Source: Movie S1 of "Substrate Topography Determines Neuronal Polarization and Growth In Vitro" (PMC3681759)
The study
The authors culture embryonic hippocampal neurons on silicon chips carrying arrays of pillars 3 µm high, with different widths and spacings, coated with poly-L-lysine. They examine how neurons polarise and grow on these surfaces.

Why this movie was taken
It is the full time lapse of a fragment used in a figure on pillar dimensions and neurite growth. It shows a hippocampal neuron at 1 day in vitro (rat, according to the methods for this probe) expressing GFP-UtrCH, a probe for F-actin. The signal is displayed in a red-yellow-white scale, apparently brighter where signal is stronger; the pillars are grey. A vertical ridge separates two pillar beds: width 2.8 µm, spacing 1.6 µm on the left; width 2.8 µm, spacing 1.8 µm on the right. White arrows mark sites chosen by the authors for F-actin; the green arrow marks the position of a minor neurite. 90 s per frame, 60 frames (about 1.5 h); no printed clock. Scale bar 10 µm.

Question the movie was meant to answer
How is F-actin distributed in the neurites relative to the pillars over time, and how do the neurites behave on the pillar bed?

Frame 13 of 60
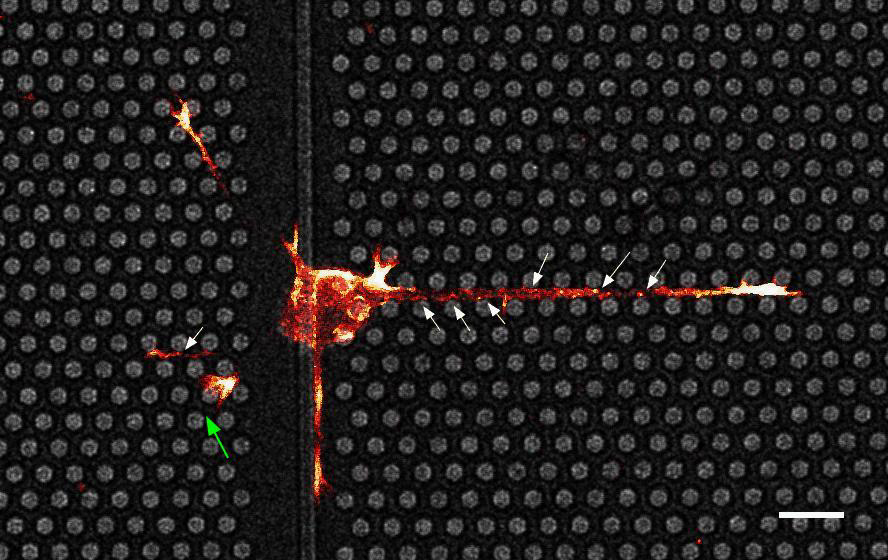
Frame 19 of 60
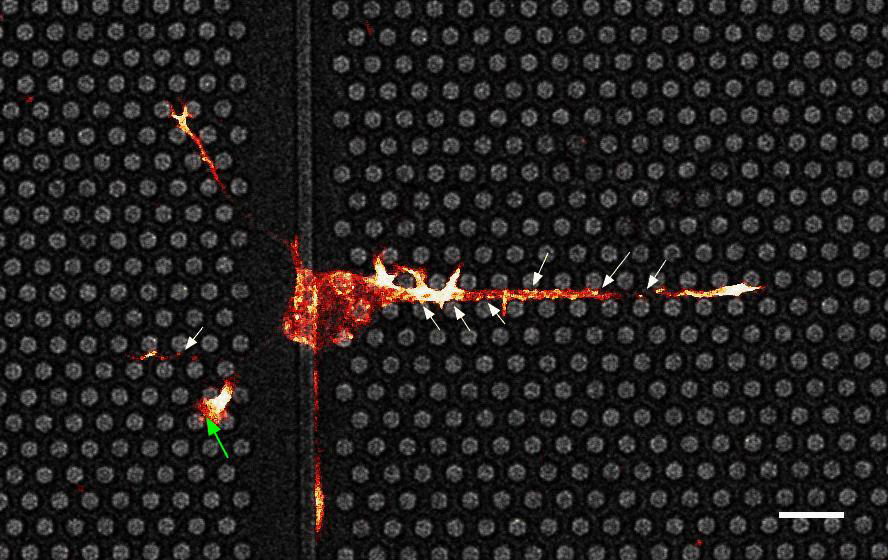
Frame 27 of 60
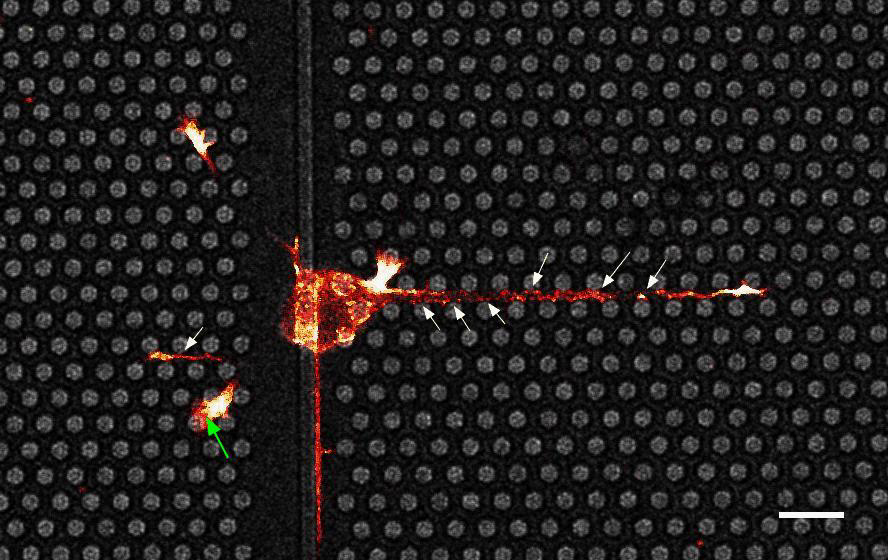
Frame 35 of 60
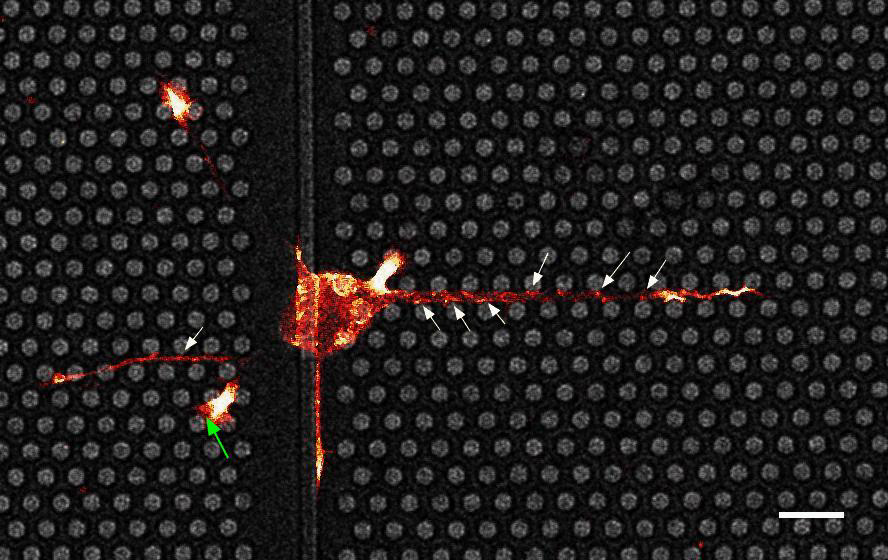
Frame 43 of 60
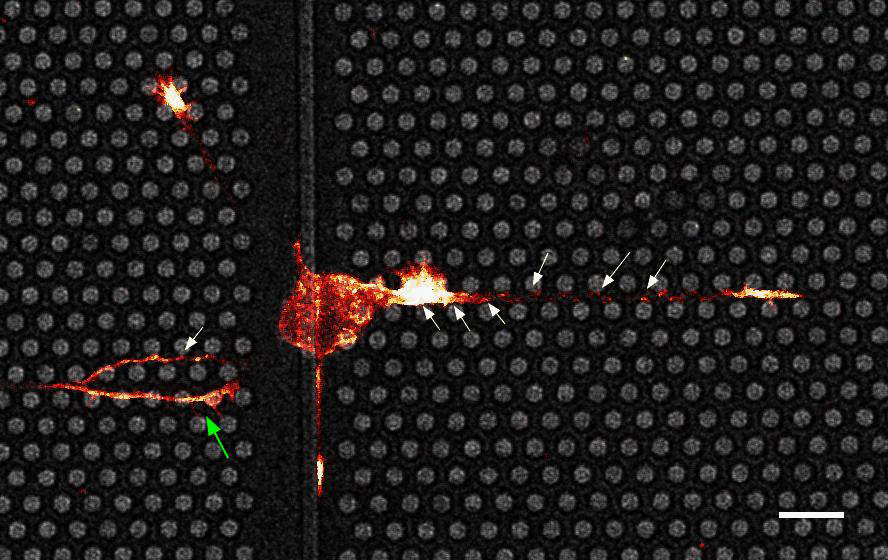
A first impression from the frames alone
F-actin appears to travel around the soma cortex and feed the axon base before launches. Seen: F-actin is bright at the lower, gap-facing soma edge in frame 9, at the upper ridge corner in frame 11, along the top edge in frames 12-13, and in the axon-base fan in frames 13-14. The top edge then dims and the axon launches its wave by frame 16. The later half of this sequence repeats: the upper corner and top edge brighten in frame 39, the top edge and axon base are bright in frame 41, and the launch comes by frame 43 as the top edge dims. Inference: a cortical actin wave may circulate in the soma and become a neurite wave when it meets a neurite base, so axonal launches would be the exit of a somatic wave. The notes treat the base as the origin. Established: self-propagating cortical actin waves occur in other cell types, and growth cone-like waves are known in neurites. Caution: only two sequences are seen, the lower-edge start is clear in only one, and independent flares could mimic travel.

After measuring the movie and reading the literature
One actin flare spreads before an axon wave
In one young neuron a bright patch of actin filaments at a corner of the cell body spread a few micrometres towards the axon before one of about five waves entered the axon, so the film gives no good sign that actin circles the cell body to trigger such waves.

The tests that matter for the main claim came out against it. If F-actin circled the soma and left as axonal waves, most launches should follow a band moving along the soma edge. Only 1 of about 5 does, in one cell. More cells, flat controls and a membrane marker are not available.

The flares themselves are seen. After drift correction, the lower-left corner on the ridge, the upper ridge corner and a fan at the axon base brighten and fade over minutes.

The sequence in frames 9-15 is partly as described. The upper corner flares at frame 10, and the excess signal then spreads along the top edge, its centroid shifting about 4.5 µm in 7.5 minutes. This beats shuffled data. The brightest spot itself moves only about 1 µm, and the last part overlaps a pillar ring. The supposed start at the lower edge is not joined to the corner: that leg fails the same test, and the corner had flashed before the lower edge peaked. The filopodium at the axon base rose at frame 11, before the near end of the top edge at 13, although the base beneath it is less clear.

The second sequence, frames 39-43, is not confirmed. The band before that launch is no stronger than in most windows, the centre of the soma brightened at the same time, and the fan had been bright through most of frames 21-41. The method is able to see waves: it finds the axon wave at frame 42 easily. Without frames 8-15 nothing is left of the band or of the correlation with the axon.

I therefore favour separate flares, with the axonal waves built at the fan. Whether the one corner flare added to one launch is untested, as are its cause and whether actin moved or assembled in place. I had thought that the flares might serve other neurites, since some precede their restart, but the control region correlates with the downward neurite too, so that link is unspecific.

The source paper does not report this. Fig. 5D, from the same film, shows the left neurites, Fig. 6 growth cones, and Fig. 8A a cartoon of F-actin moving to the pillar side before the first neurite. The nearest known result, PMC13538037, shows somatic actin patches preceding waves that enter one neurite. What would be new is a single sideways spread, which is too little to build on.

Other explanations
1. Somatic cortical wave feeding the axon (the reader's reading). For: one band, five frames before launch 15. Against: 4 of 5 launches fail, lower-to-corner leg fails, fan's filopodium starts early, correlation lost without the event. As a rule for this cell about 0.05; for the single event about 0.15-0.2.
2. Flares tied to other neurites. For: lower-left flare (25-33) overlaps relaunch of the upper of two left neurites (29-31); corner rise (22-25) precedes the upper-left neurite's restart (25-26). Lower-left and corner signals correlate with the downward neurite (0.37, 0.40). Against, found on checking: the lower-left correlation is gone in frames 31-60 (p=0.47) and weak in 17-60 (p=0.27); the fan and the soma-centre control correlate with that neurite too (control 0.44 in frames 17-60), so the link is not specific. Many lags and regions were tried without correction. About 0.2; it can hold together with the best explanation.
3. Cell-wide change in signal. For: soma-centre control rises in frames 38-41 and tracks the downward neurite. Against: the control is steady (41-59) in frames 5-20, when the corner flare occurs. Likely contributes to the second sequence (about 0.5), not to the first (below 0.1).
4. Focus or height: the soma lies over a ridge and pillars, so membrane rising or sinking could look like flares. No focus or membrane channel; cannot be excluded. About 0.1.
5. Display clipping hides true amplitudes but does not create the order.

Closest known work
Nearest: PMC13538037 (Nature 2026; opened). Somatic actin patches precede perisomatic waves that move into a single adjacent neurite in DIV-1 neurons; somatic ARP3 patches were largely stationary. Same: soma as source, entry into one neurite. Differs: cortical neurons, no pillars; the passages I read describe no spread along the soma edge. What is left as new is only one few-µm sideways spread in one cell.
PMC5372798 (opened): waves run soma to tip; model in which material builds up in the soma to a threshold. Similar supply idea, no edge wave in the passages read.
PMC4805541 (opened): actin waves start at the cell body, 2-3 µm/min, in hippocampal neurons.
PMC5741660 (opened): waves emerge at the neurite base; fits the base-origin reading.
PMC6893363 (opened): radial F-actin delivery from soma to periphery, not along the edge.
PMC12457675 (opened): topography and actin waves in neurites; cell body excluded from analysis, broad cell-body fronts mentioned for other cells.

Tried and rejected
Results against my own reading or withdrawn: (a) the single band passes its null, so pure coincidence of flares is not proved; the scan was made after seeing the event. (b) My first lead, flares serving the downward neurite, is weakened: the soma-centre control and the fan correlate as well. (c) The full path from lower edge to top edge scores 1.98 (p=0.015), but its lower leg alone fails, so the score comes from the corner and top edge. (d) The fan's base (as opposed to its filopodium) is uneven: 105, 88, 119, 143, 181, 203 in frames 9-14, so its start can be read as frame 11 or 13.
Also tried: drift, splices and saturation; soma build-up before launches, 71-77 before launch 15 and 72-79 before 42 but 60-69 before 53 and 56, so no rule. An axon-front tracker failed after frame 38 by catching the distal growth cone and was not used there. Launch frames were read by eye from the base trace, with 56 possibly a continuation of 53. Could not be run: more cells, flat substrate, faster volume imaging, membrane marker, perturbation. Searches found no report of a wave round a neuronal soma in open papers.

